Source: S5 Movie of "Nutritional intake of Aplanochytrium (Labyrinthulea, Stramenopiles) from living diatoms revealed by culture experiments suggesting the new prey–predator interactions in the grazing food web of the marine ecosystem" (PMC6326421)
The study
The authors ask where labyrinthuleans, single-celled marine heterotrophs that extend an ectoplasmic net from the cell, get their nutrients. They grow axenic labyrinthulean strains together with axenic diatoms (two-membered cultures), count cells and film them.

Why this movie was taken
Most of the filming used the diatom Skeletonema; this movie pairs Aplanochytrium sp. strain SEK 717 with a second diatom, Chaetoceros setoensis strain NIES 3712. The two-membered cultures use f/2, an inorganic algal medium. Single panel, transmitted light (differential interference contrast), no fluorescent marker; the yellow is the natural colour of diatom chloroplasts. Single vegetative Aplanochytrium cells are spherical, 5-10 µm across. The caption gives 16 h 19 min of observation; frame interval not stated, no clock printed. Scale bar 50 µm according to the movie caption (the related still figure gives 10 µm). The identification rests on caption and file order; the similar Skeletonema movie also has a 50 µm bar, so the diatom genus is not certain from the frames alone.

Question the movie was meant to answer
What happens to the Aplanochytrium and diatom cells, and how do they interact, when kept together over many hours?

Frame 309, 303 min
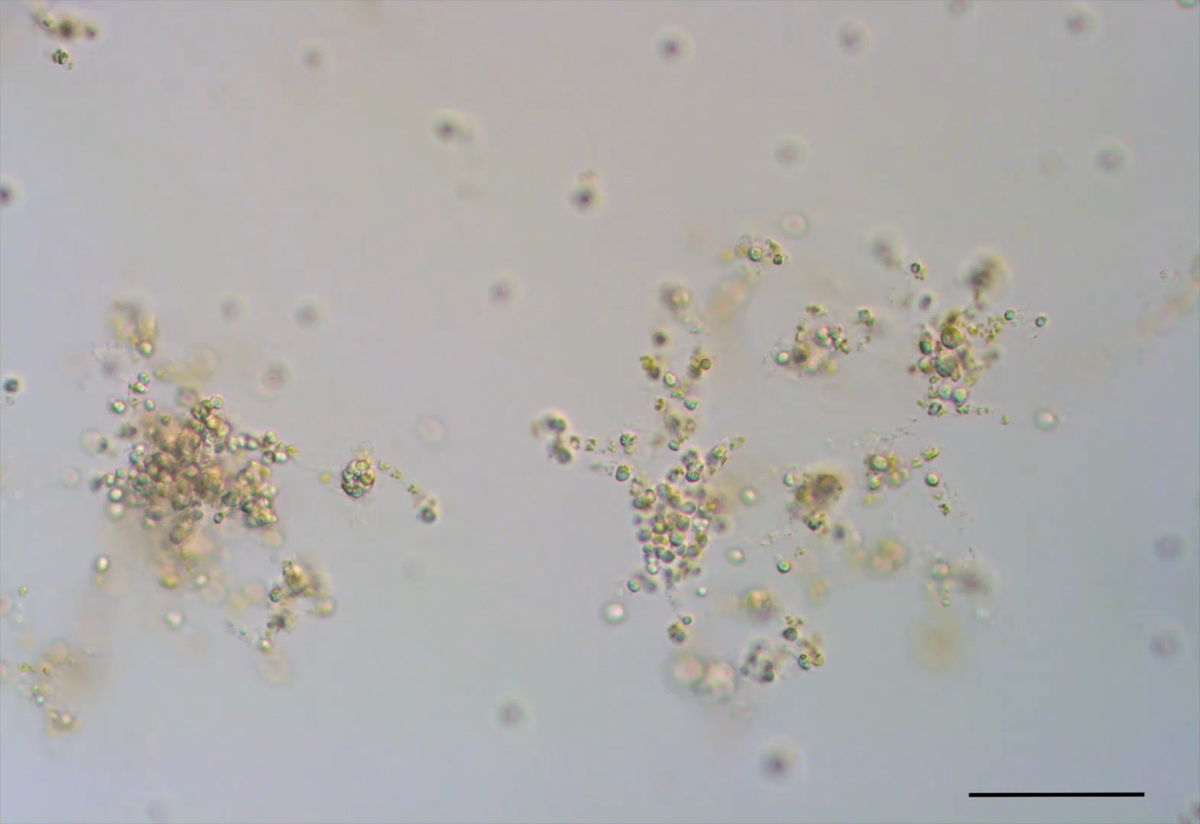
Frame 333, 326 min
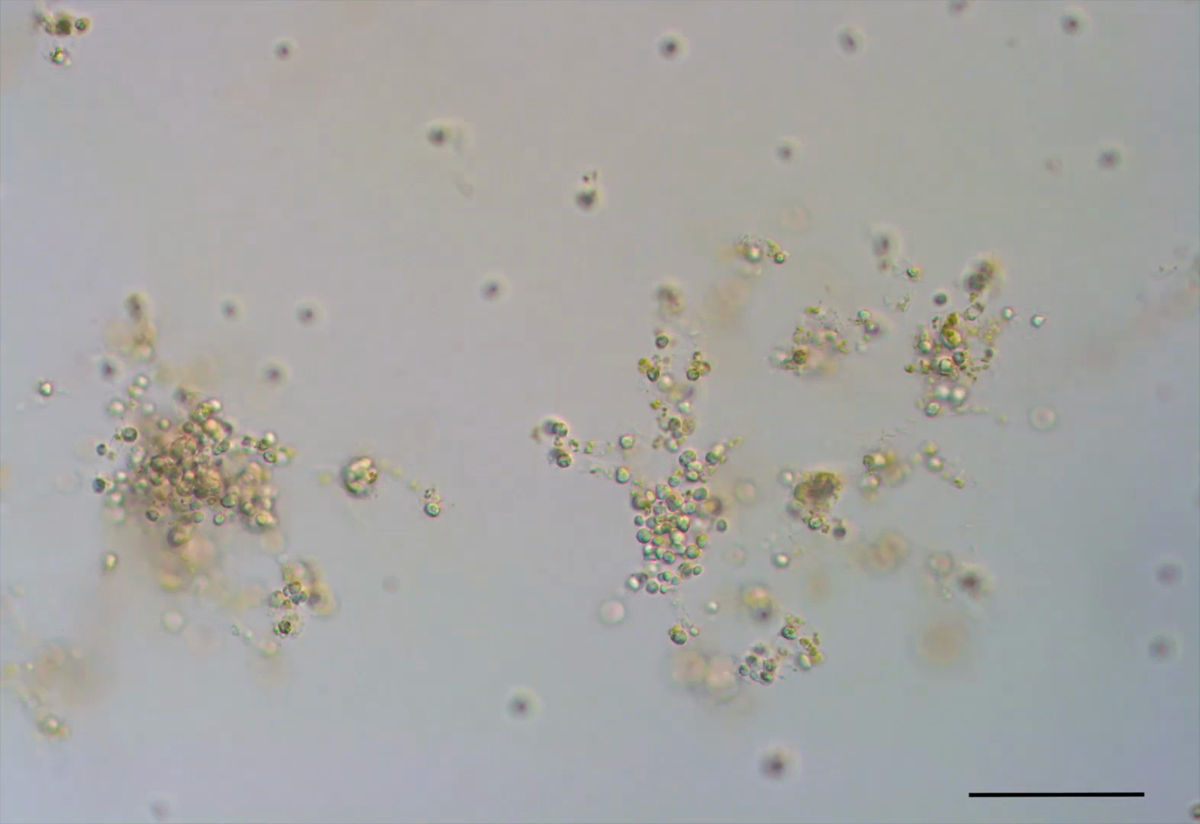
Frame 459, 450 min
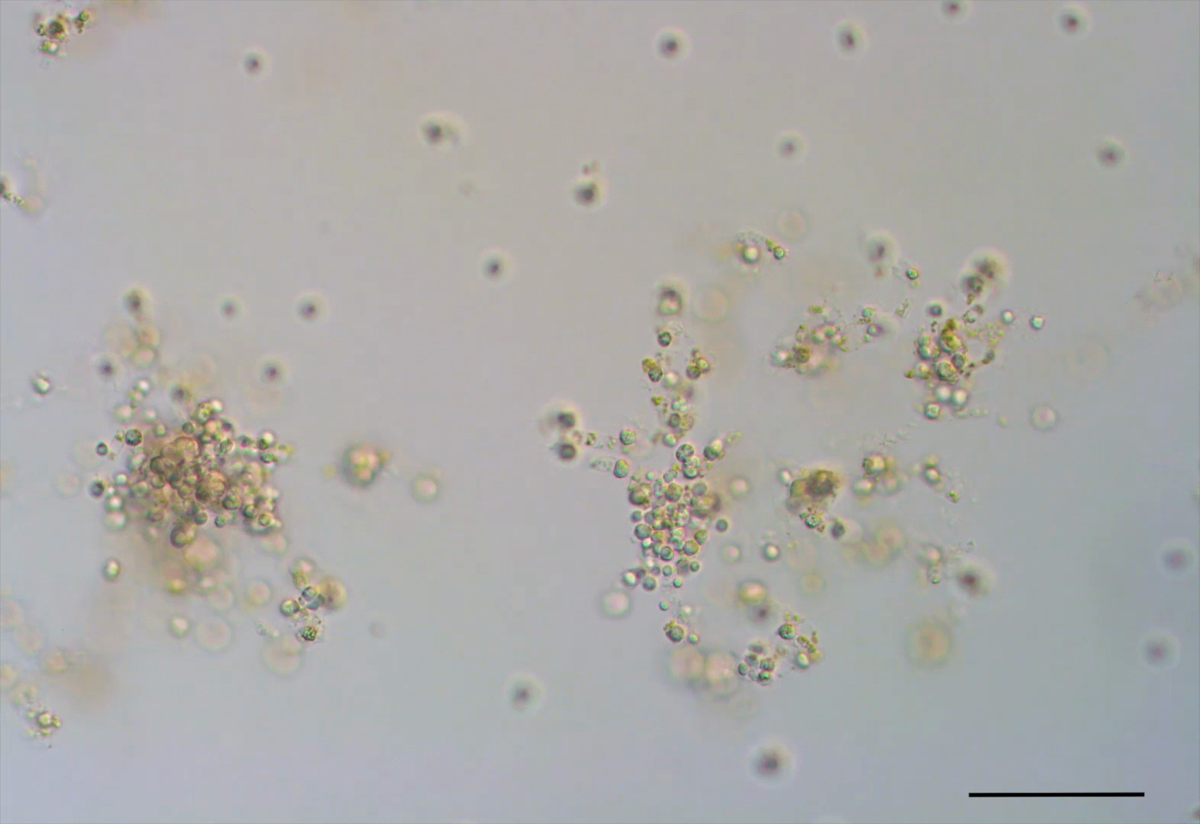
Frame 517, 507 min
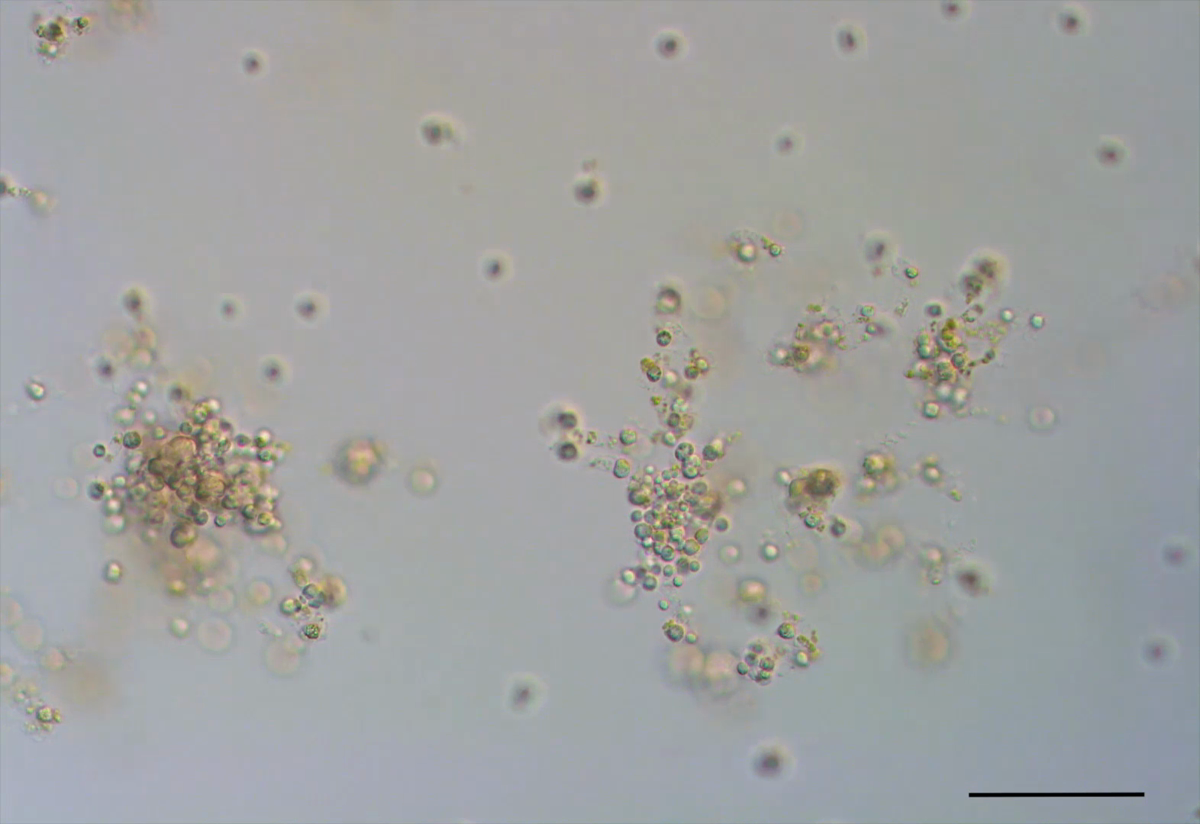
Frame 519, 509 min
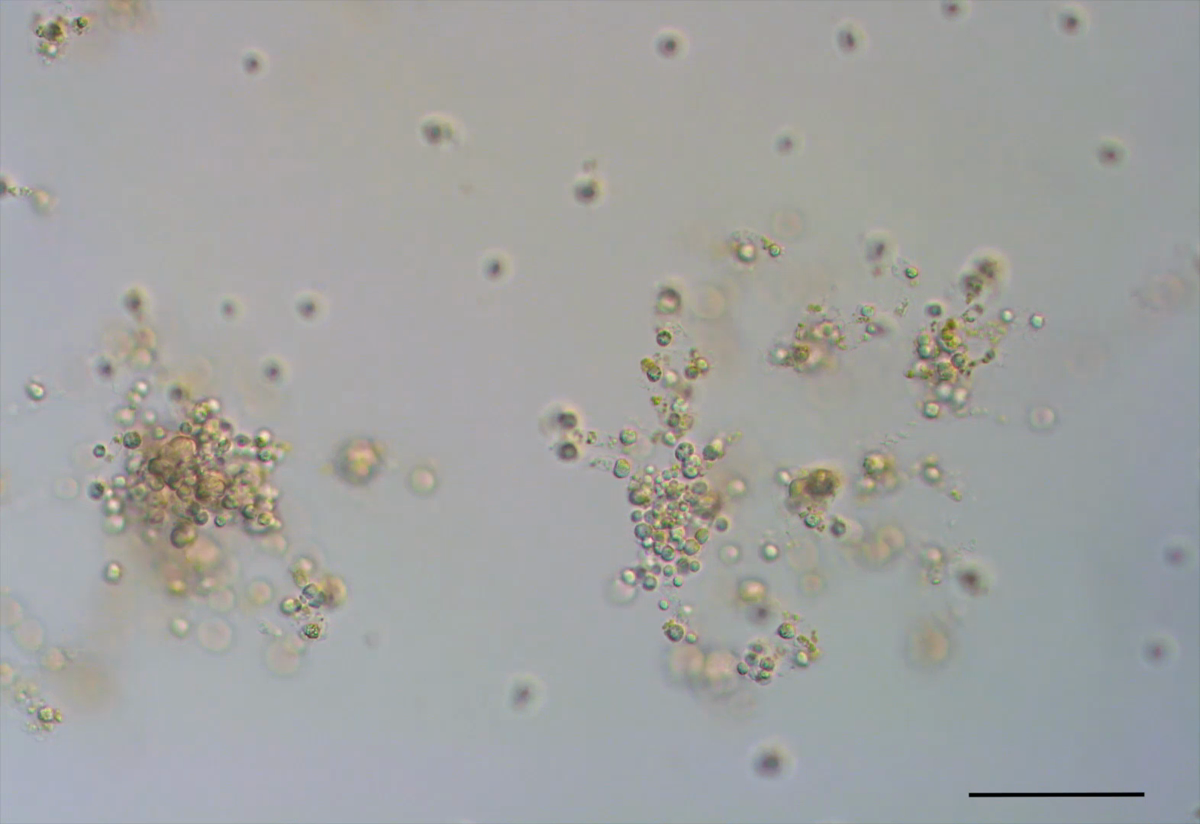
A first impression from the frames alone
Solitary Aplanochytrium-like cells stay single and about the same size for nearly 12 h while clustered cells grow and sporulate. Frames: about a dozen single cells hold nearly the same places from about 252 to 950 min, some only tens of micrometres from a feeding group, with no obvious enlargement. Cells touching diatom material widen and then break into many small bodies. The solitary cells share the same water, so they act as an internal control. Inference: growth and sporulation depend on contact, or on a net link, with diatom material, and dissolved products released nearby are not enough. Alternatives: they are another stage, dead, or too defocused for growth to be measured. The lowest one looks lobed from about 643 min, so the arrest may not be total.

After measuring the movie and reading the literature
Half the lone cells also divide or release
Ten Aplanochytrium-like cells sitting apart from diatom-feeding clumps kept their places for hours, but five of them later became two-lobed or came apart into smaller bodies, so they are not a clean non-growing control.

Aplanochytrium feeds on diatoms through its net and then sporulates. The first reader saw lone cells beside feeding clumps that seemed not to grow for nearly twelve hours and took them as an internal control showing that contact is required. Two tests that this claim needs are missing: size cannot be measured reliably at this focus, and net links cannot be seen.

The lone bodies are real and keep their places: between 450 and 845 min thirteen of fourteen moved at most 1.4 um and one about 2.4 um. Some were still gliding in until about 300-340 min, and diatom chains crossed this water until about 180 min, so earlier feeding is possible.

They are not uniformly arrested. Of ten clearly separate cells, 26-70 um from diatom-coloured material, five changed on their own. F is cleanest: with nothing beside it at frames 893-911, it comes apart at 915-927 into several small bodies. I sheds a body and leaves as a lobed group; N comes apart, although gliders were near. H and K slowly become two-lobed; a refocus earlier in the movie changed axis ratios by at most 0.32, while H rose from 1.32 to 2.17 by frames 897-909 and K from 1.09 to 1.58. Against this, A, D and O stay single, G changes little, and E changes only after a glider touches it. Near debris, C and L also lose parts.

Size settles nothing. Ten of fourteen widen by more than 15%, but width follows darkness (r=-0.94), and one refocus altered width by up to 2 um. Attached cells on the same plane show no clear growth by a similar method although they later break up, and circle fits in the cluster failed. The contrast between growing clustered cells and static lone cells is therefore unmeasured.

The rule itself is already in the source paper. Alone in f/2 Aplanochytrium does not multiply, and behind a filter from diatoms or from a feeding co-culture it hardly multiplies. That used another strain and Skeletonema. Its figures of this kind of film show feeding and release at clumps, not lone-cell fates.

What is seen is mixed fate: about half of ten lone cells split, shed bodies or become two-lobed. Why is untested: a stored meal, a long net (nets can exceed 50 um) or touching gliders are all open. S1 and S4 could not test it. In-focus filming of lone cells with visible nets would decide.

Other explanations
1) True arrest for lack of diatom contact, applying to all lone cells (about 10%). For: A, D, O single to the end, G nearly so; the paper's isolated cultures hardly grow. Against: F, I, N, H, K. It may hold for the unchanged cells alone, but net links cannot be excluded: distances are 26-70 um and nets occasionally exceed 50 um. Earlier feeding is also possible: diatom chains crossed this water until about frame 183.
2) Focus change explains the size changes (about 50%) but not the fates (about 5%). For: r=-0.94, up to 2 um from one refocus. Against for fates: axis-ratio control and bodies seen coming off.
3) Gliders attaching to or dragging the cells explain all late events (about 15%). For: E, gliders near N and L. Against: none beside F before 915; H and K change hours earlier.
4) Dead cells or debris (about 5% for all; plausible for M, and for matter attached to C). Against: A, B, F and H were seen moving to their places.

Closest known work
PMC6326421 (source, opened): nearest. Same: contact-dependent nutrition; enlarged fed cells become sporangia. Differs: population counts and membrane flasks with another strain and diatom; sporulation shown at a clump. Left as new: only the individual fates of ten lone cells in one field. PMC13685785 (passages opened): aplanochytrids tested against various algae; those to which nets do not adhere are not targeted; no lone-cell fates in the passages read. PMC12221091 (not opened, abstract only): Aurantiochytrium settlement and net formation. Five searches showed no closer report; they match PMC titles and abstracts only.

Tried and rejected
My first wording said 'most' lone cells changed; the count is 5 of 10 clearly separate cells (7 of 14 adding L and C), so it was narrowed. Apparent diameter as growth: confounded with focus. Same kind of measurement on attached dark cells did not recover growth, so a null in lone cells would carry no weight. Hough circles in the cluster: capped at 60 and full of false fits. Axis ratio survived a refocus control for H clearly and K modestly, not for G or I. Open-water blob counts late on are mainly newly arrived gliders. First tracking script crashed.

